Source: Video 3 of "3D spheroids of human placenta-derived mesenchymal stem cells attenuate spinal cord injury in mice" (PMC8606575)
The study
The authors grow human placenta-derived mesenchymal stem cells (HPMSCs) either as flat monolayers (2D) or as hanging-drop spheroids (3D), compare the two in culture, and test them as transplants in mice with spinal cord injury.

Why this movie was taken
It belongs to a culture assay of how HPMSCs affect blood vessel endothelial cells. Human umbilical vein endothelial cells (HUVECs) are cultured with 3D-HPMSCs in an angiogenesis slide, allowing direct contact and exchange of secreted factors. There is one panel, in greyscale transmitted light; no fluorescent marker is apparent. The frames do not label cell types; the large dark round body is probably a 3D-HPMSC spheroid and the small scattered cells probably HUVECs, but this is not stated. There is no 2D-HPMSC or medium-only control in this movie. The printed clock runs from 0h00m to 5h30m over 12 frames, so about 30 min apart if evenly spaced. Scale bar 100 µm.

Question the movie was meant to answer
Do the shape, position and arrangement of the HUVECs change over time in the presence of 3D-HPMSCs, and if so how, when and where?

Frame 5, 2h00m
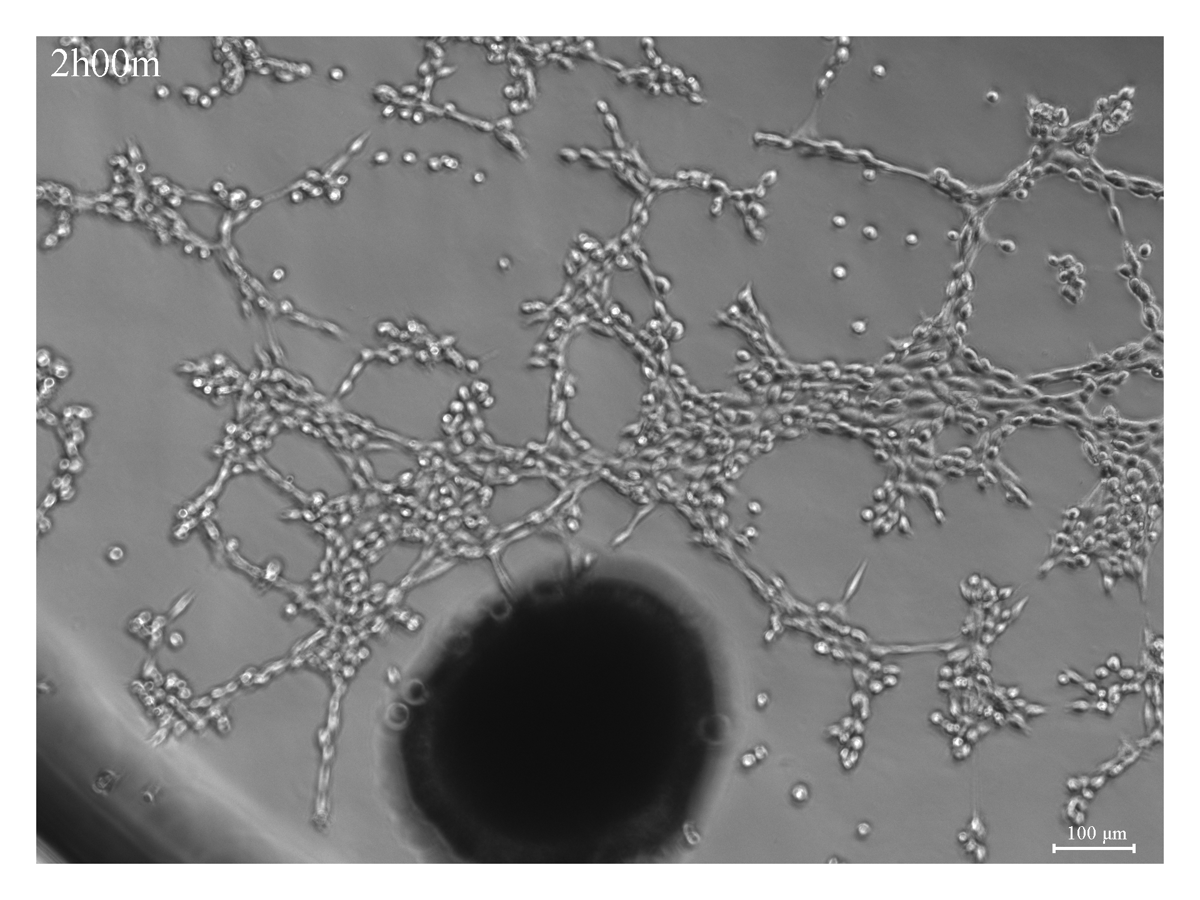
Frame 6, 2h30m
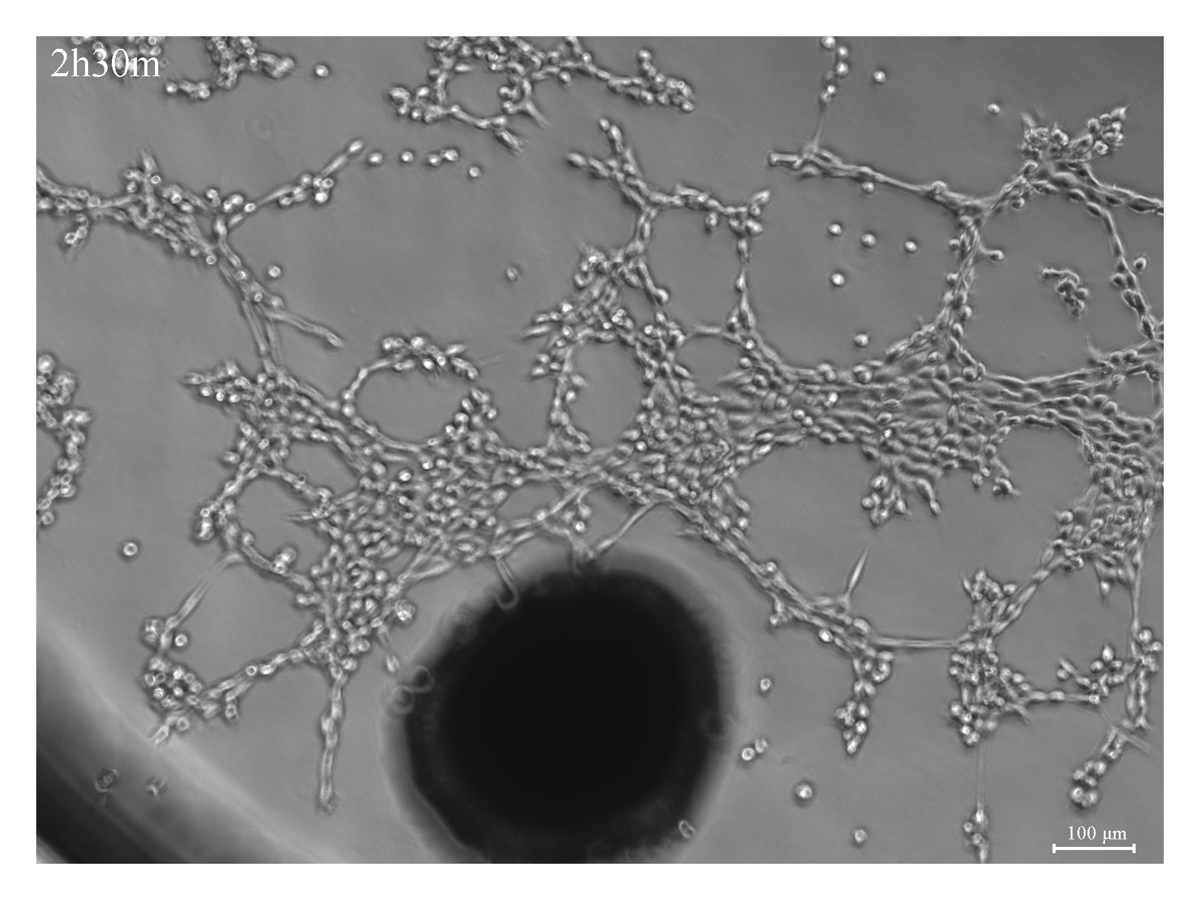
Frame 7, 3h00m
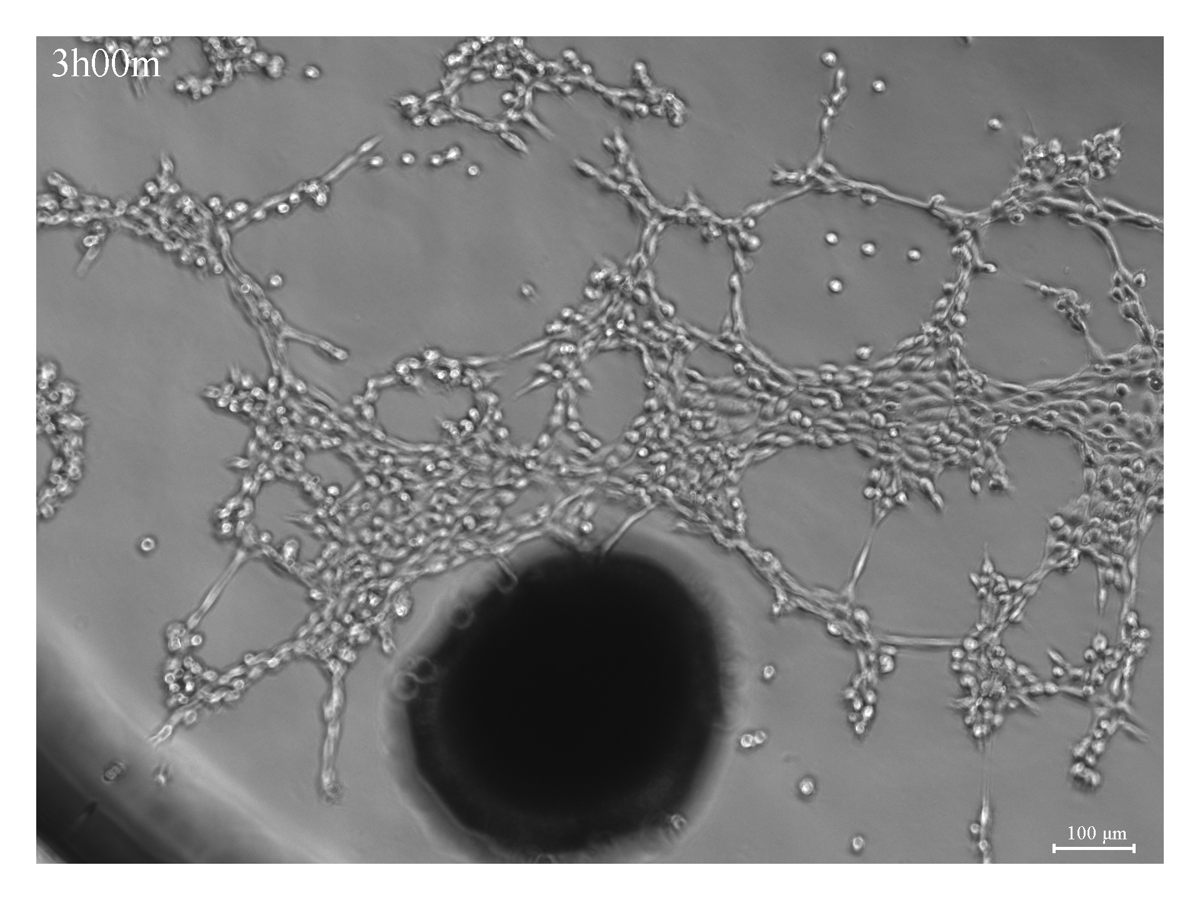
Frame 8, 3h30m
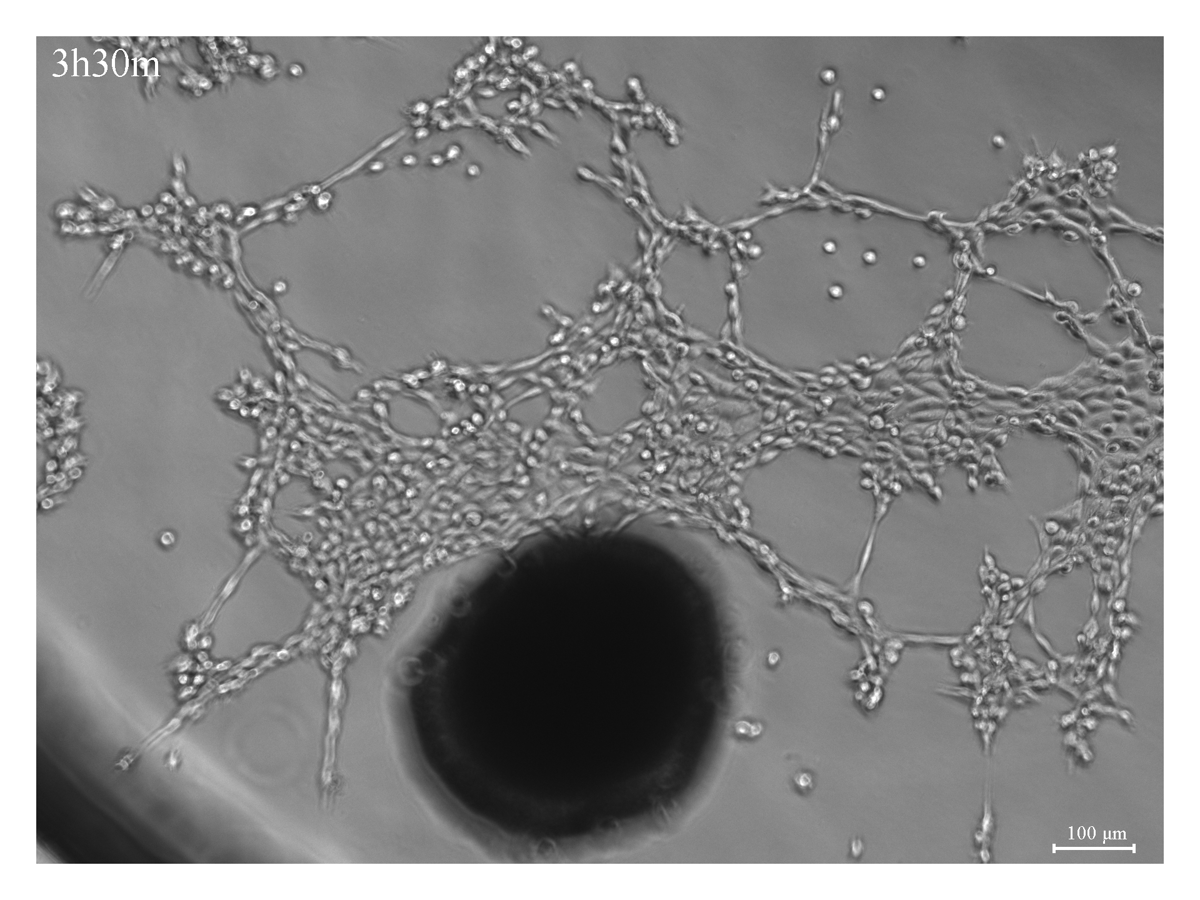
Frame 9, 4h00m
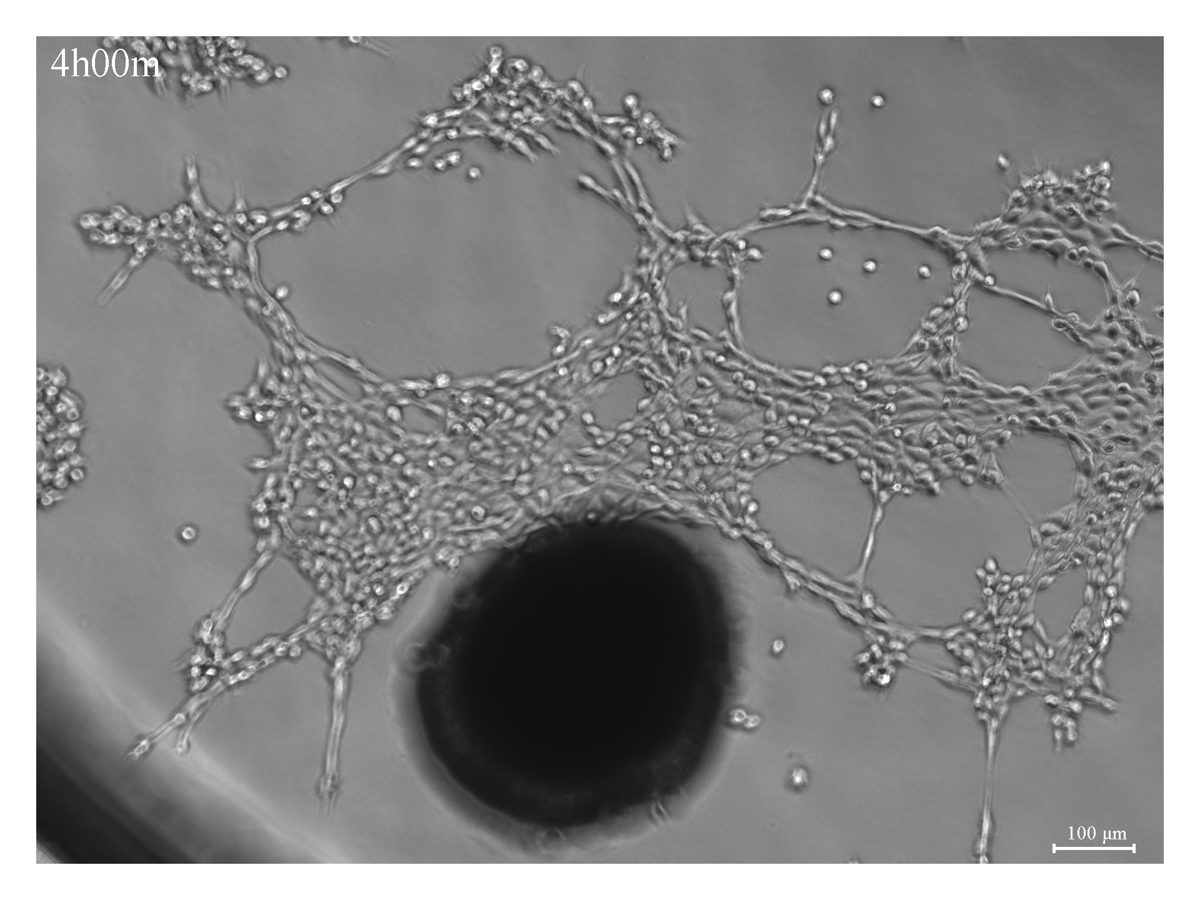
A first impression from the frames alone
The endothelial network appears to haul a roughly 400 µm spheroid, which moves further than cells on nearby gel. Seen: from about 2h00m the spheroid moves steadily into the contracting network while the well edge stays almost still. Late on it moves further than round cells along its lower margin. Established: endothelial traction deforms soft matrix. Inference: gel dragging alone should carry neighbours at a similar rate, so the excess suggests direct pulling through attached cells, or rolling. The usual picture is endothelial cells being recruited to a stem cell spheroid. Here the spheroid itself travels, so final closeness does not measure endothelial attraction.

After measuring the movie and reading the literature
Contracting cell network carries stem-cell ball along
In one movie a stem-cell ball about 0.4 mm wide travels roughly 0.12 mm toward a contracting blood-vessel-cell network in 3.5 hours; cells on its right side move just as fast and those on its left about half as fast, so it is probably mostly carried with the shrinking gel, and an extra direct pull is neither shown nor excluded.

What this movie cannot settle comes first: it has no beads beneath the spheroid, no inert sphere and no contractility control. Displacement is measured; its cause is inferred, from one spheroid in one field.

A dark body, presumably the stem-cell spheroid, does travel. It is about 385 by 404 µm and moves about 124 µm up and slightly right between 2h00 and 5h30, ending with its upper rim against the endothelial sheet. Both top and bottom edges move while width stays constant, so this is translation, not growth. It was already moving before 2h00, and the well-edge shading also creeps by 12-15 px. Drift cannot be the main cause, because three isolated cells across the network move the opposite way by 49-65 px.

The first reader's decisive claim was that the spheroid outruns cells on nearby gel, implying direct pulling or rolling. The evidence is divided. Of three free cells or pairs followed nearby, one matched the spheroid (98 against 102 px), keeping a gap of 51-61 µm, while two moved less, by 72 and 22 px upward. At spheroid height, flow on the right averages 13-15 px per frame, the same as the spheroid's 14, and does not decay out to 220 px, so the spheroid is unlikely to be what drags it. On the left it is about half that. An affine fit over all surroundings predicts half the spheroid's motion, and far-right columns move 8-10 px. So an excess over local flow is neither established nor excluded.

The whole field converges on a line through the network. I put 65% on the spheroid mainly riding a substrate contracted by endothelial cells and 28% on substantial added pulling through the strands seen in frames 2-7. Rolling is not demonstrated. That the substrate is a soft gel is itself inferred: Methods does not name it.

The source paper reports tube counts and stills; I found no spheroid movement in the text passages, Fig. 3 or legends. The mechanism is known: cells and gel co-move in Matrigel patterning (PMC6834294) and embedded microspheres are swept beneath endothelial networks (PMC6327038). Only the 400 µm passenger is new, with n = 1. A modest caution follows: final closeness of spheroid and network need not measure endothelial attraction, because here the spheroid itself moved.

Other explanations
1. Direct pulling through attached strands as a major addition to substrate transport (about 28%). FOR: stalks join network to rim in frames 2-7; spheroid outpaces left flank, lower-right cell, far-right columns and affine fit. AGAINST: it does not outpace the right flank at the same height or the free right-hand cell. Motion also persists in frames 8-12, although direct contact with the sheet persists then too, so this last point is weak.
2. Rolling (about 10% that it contributes materially; can coexist with either). FOR: rim cells shift in the spheroid-centred view. AGAINST: silhouette orientation changes only -0.78 to -0.72 rad in frames 8-12; rim marks do not fit one rigid rotation and may be migrating cells. Rolling of an opaque body about an in-plane axis cannot be judged.
3. Spheroid's own traction or crawling (about 5%): cannot be separated, but convergence extends across the field, centred above the spheroid.
4. Stage drift (under 3% as main cause): opposed motions; shared shift at most 12-15 px.
5. Segmentation error or growth: rejected; width stays 313-321 px and top and bottom edges both move up.

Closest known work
PMC6834294 (opened by passages) is nearest: Matrigel patterning by endothelial, mesenchymal and epithelial cells. Tracked ECM features co-move with cells; cells are repositioned by 'a contractility-driven convective plastic flow'; blebbistatin and Y27632 slow hole expansion; authors urge care in interpreting tube assays. Same: convergent co-flow. Different: no large passenger.
PMC6327038 (opened by passages): ECs on Matrigel with embedded fluorescent microspheres; matrix is recruited beneath forming networks and the deformation is lasting. Same: passive objects moved by EC traction. Different: 1 µm beads.
What is left as new: only that a roughly 400 µm spheroid is displaced over 100 µm with the flow, n = 1.
PMC12650645 (opened by passages): islet clusters with HUVECs on Matrigel; no passage on motion found.
Seen only as search hits: PMC9953911, PMC9617469. No paper found that tracks an MSC spheroid carried by a HUVEC network; the searches cover open titles and abstracts only.

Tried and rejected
Phase correlation of the well-edge region returned zeros, perhaps locked on the fixed image border; replaced by profile matching along the edge normal, with one of five anchors discarded. A half-height edge measure was unusable. Low-texture bare-gel tracking gave mixed or near-zero vectors, perhaps fixed optical pattern, so it neither supports nor refutes gel motion; flow uses textured patches only. Centroid rejected before frame 8 because the spheroid is cropped. Rotation by rim marks was inconsistent. Several automatic cell tracks jumped identity and were dropped. Spheroid speeds per interval differ by up to about 7 px between top-edge and side-edge methods, so the apparent burst at frames 6-7 is not relied on. My first draft's stronger preference for gel transport (75%) was lowered after counting neighbours.

